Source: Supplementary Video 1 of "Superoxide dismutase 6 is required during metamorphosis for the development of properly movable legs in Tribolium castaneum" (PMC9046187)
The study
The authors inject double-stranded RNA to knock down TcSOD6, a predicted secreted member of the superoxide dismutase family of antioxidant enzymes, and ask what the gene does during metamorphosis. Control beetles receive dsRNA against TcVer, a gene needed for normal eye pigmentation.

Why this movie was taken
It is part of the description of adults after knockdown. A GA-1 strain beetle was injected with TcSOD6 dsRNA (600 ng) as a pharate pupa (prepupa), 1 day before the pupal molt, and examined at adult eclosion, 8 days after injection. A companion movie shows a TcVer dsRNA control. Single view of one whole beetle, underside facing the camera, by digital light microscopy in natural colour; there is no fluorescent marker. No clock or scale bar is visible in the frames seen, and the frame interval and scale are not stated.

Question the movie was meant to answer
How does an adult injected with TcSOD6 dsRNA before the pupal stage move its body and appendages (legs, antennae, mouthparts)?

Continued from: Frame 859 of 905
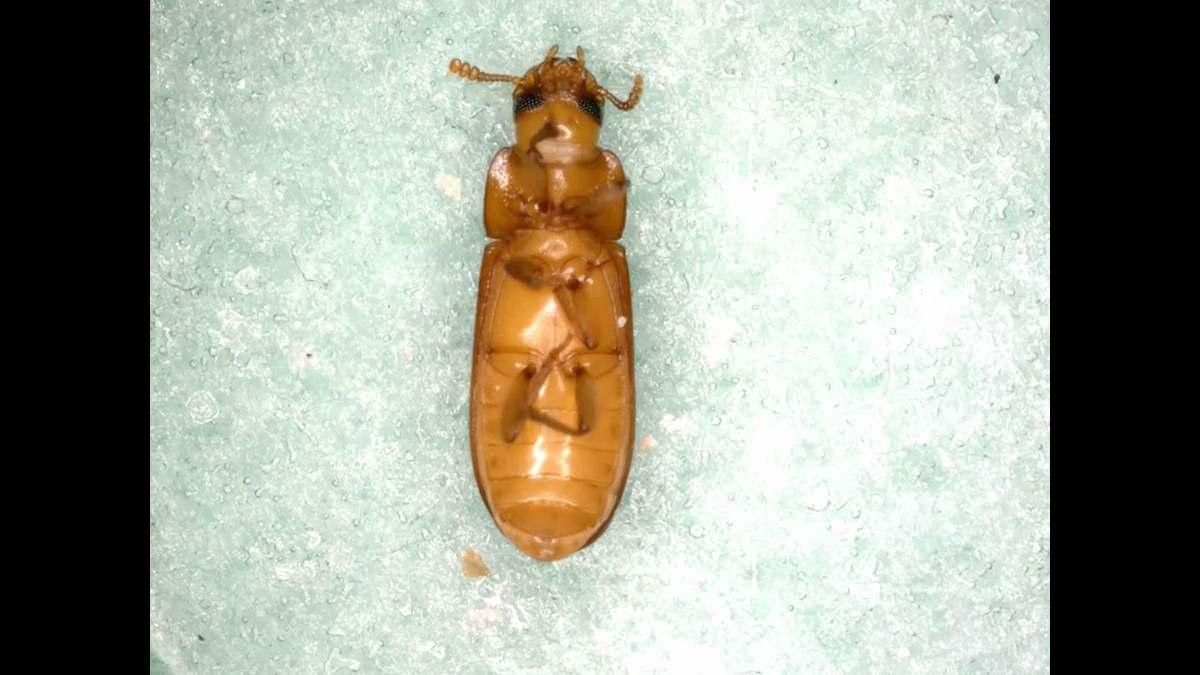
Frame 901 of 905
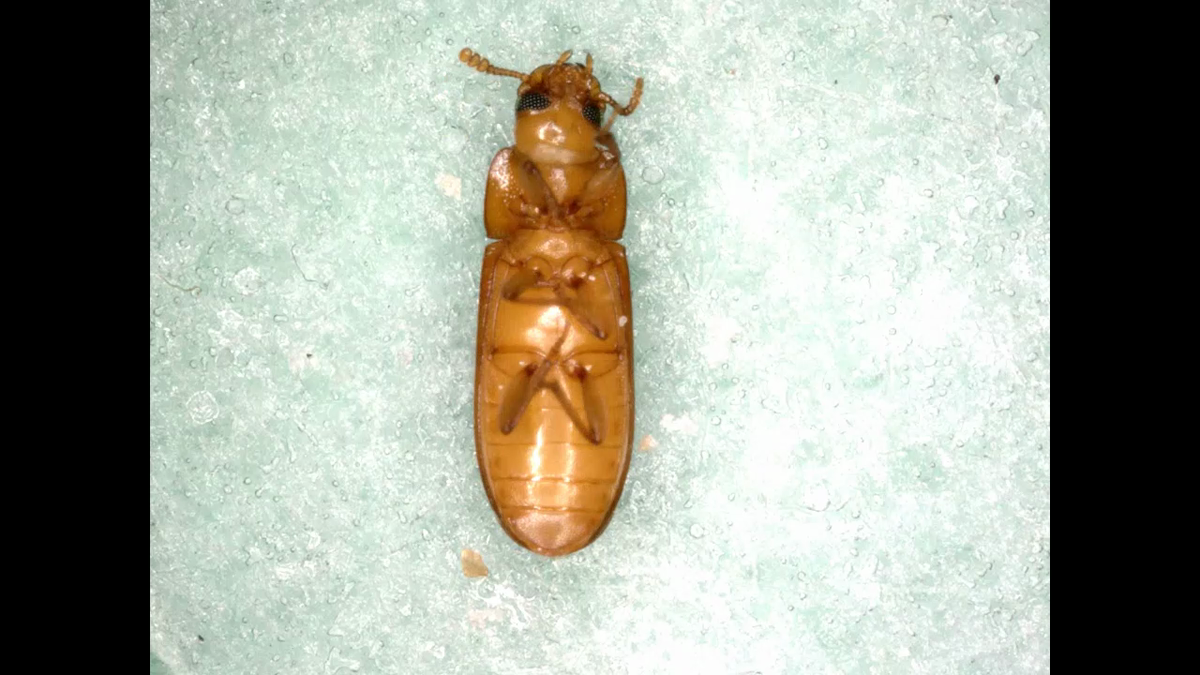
The beetle's left foreleg and neck circuits now work together, the best hint of antennal grooming in the movie. Both forelegs first fold beneath the neck with their tibiae repeatedly crossing, perhaps touching. The right then draws back, and the left extends its tibia until the foot lies beside the left eye and antennal base. Its earlier passes over that eye were brief, but this time neck muscles turn the head to that side as the foot arrives. No antenna is visibly pulled through the leg, so a coordinated search remains possible.

The right middle leg extends backward, swings forward, then ends back and folded; the left middle leg stays still. The left hind leg reaches back before its knee refolds, while the left foreleg is advancing, so no tripod forms. The right hind femur shifts slightly forward and back, its knee still folded.

The abdominal tip, which had slid out behind the elytra, pulls in again, probably by its own muscles. At the movie's end the beetle is clearly not paralysed, but it has not righted itself. The TcVer companion beetle does not turn over either, so that is no sign of a defect; that beetle does open both hind knees and reach out sideways, which this one never does with its right hind leg.

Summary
Thoracic motor circuits drive the leg muscles, and basal and neck muscles move the antennae and head. The beetle starts on its back (frame 1) and uses this system in a sustained, irregular search with its legs mostly folded over its underside. By frame 43 five of its six legs have moved, and by frame 157 the left antenna swings on its own muscles and the right hind hip has moved too.

The forelegs are the most active. They sometimes alternate (frames 597–647, 793–807), but also stroke singly or fold together; the right one cycles alone about every 12–14 frames between 485 and 549. Segments couple only briefly: the clearest tripod-like phase, at frames 719–771, dissolves by 793. Missing ground contact probably contributes; in locusts, sensory feedback is thought to help sustain tripod walking (PMC6352547).

The right hind knee stays folded from frame 1 to 901, although its femur repeatedly swings at the hip. The opposite knee bends and opens freely. The left foot passes over the left eye many times (near frames 259, 371, 449, 585, 802, 818) and rests by the eye and antennal base near 901, but no wiping confirms grooming. The trunk never rights itself.

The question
After TcSOD6 dsRNA, this adult moves all six legs at the hip, and five freely at the knee, together with both antennae and its head, but never turns over. What sets it apart from the TcVer companion beetle is reach. That beetle holds its femora out to the side and sweeps opened legs well beyond its body: appendages project past the outline beside the mid-body in over 80% of frames on each side, and beside the hind body in more than half. Here the figures are 10% or less and about 2% or less, though thin foot tips are undercounted. The control also rotates its prothorax strongly, yet it does not right itself either, so failed righting is not the difference.

The antennae swing separately at times (frames 157, 231, 719). The palps point forward and are carried with the head; no movement of their own and no chewing is resolved.

The movie therefore rules out general paralysis and, beside its control, fits restricted leg extension. One beetle per treatment and no known frame interval cannot prove an effect of TcSOD6 loss, or measure speed or force.

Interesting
1. The legs work folded inward rather than spread. Weak extensor muscles, stiff joints or slow maturation after eclosion could each do this; this beetle's cuticle also looks paler than the control's, which fits less tanning but could be lighting. I am confident of the contrast between these two animals, not of the cause. Test: score leg spread in many beetles of both groups at matched ages, and follow the same animals as they mature.

2. The right hind knee stays folded while its hip moves (frames 53, 209, 463, 781, 859), whereas both hind knees open in the control. A stiff joint, injury, weak extensor drive or active holding could explain it. I am confident of the pattern, not the cause. Test: count fixed knees in both groups, flex the joint gently under anaesthesia, and section it.

3. Few feet pass the body edge: the left forefoot often (frames 231, 629, 807), the right middle foot for a long hold (about 419–497), and the left hind foot only by crossing to the opposite side (frames 5, 141, 573, 677). In overturned lanternfly nymphs, righting begins when a probing foot touches the ground (PMC11428466), so short reach could limit righting here, although the far-reaching control also failed. I am fairly sure of the reach and speculative about its effect. Test: time righting on smooth and rough surfaces.

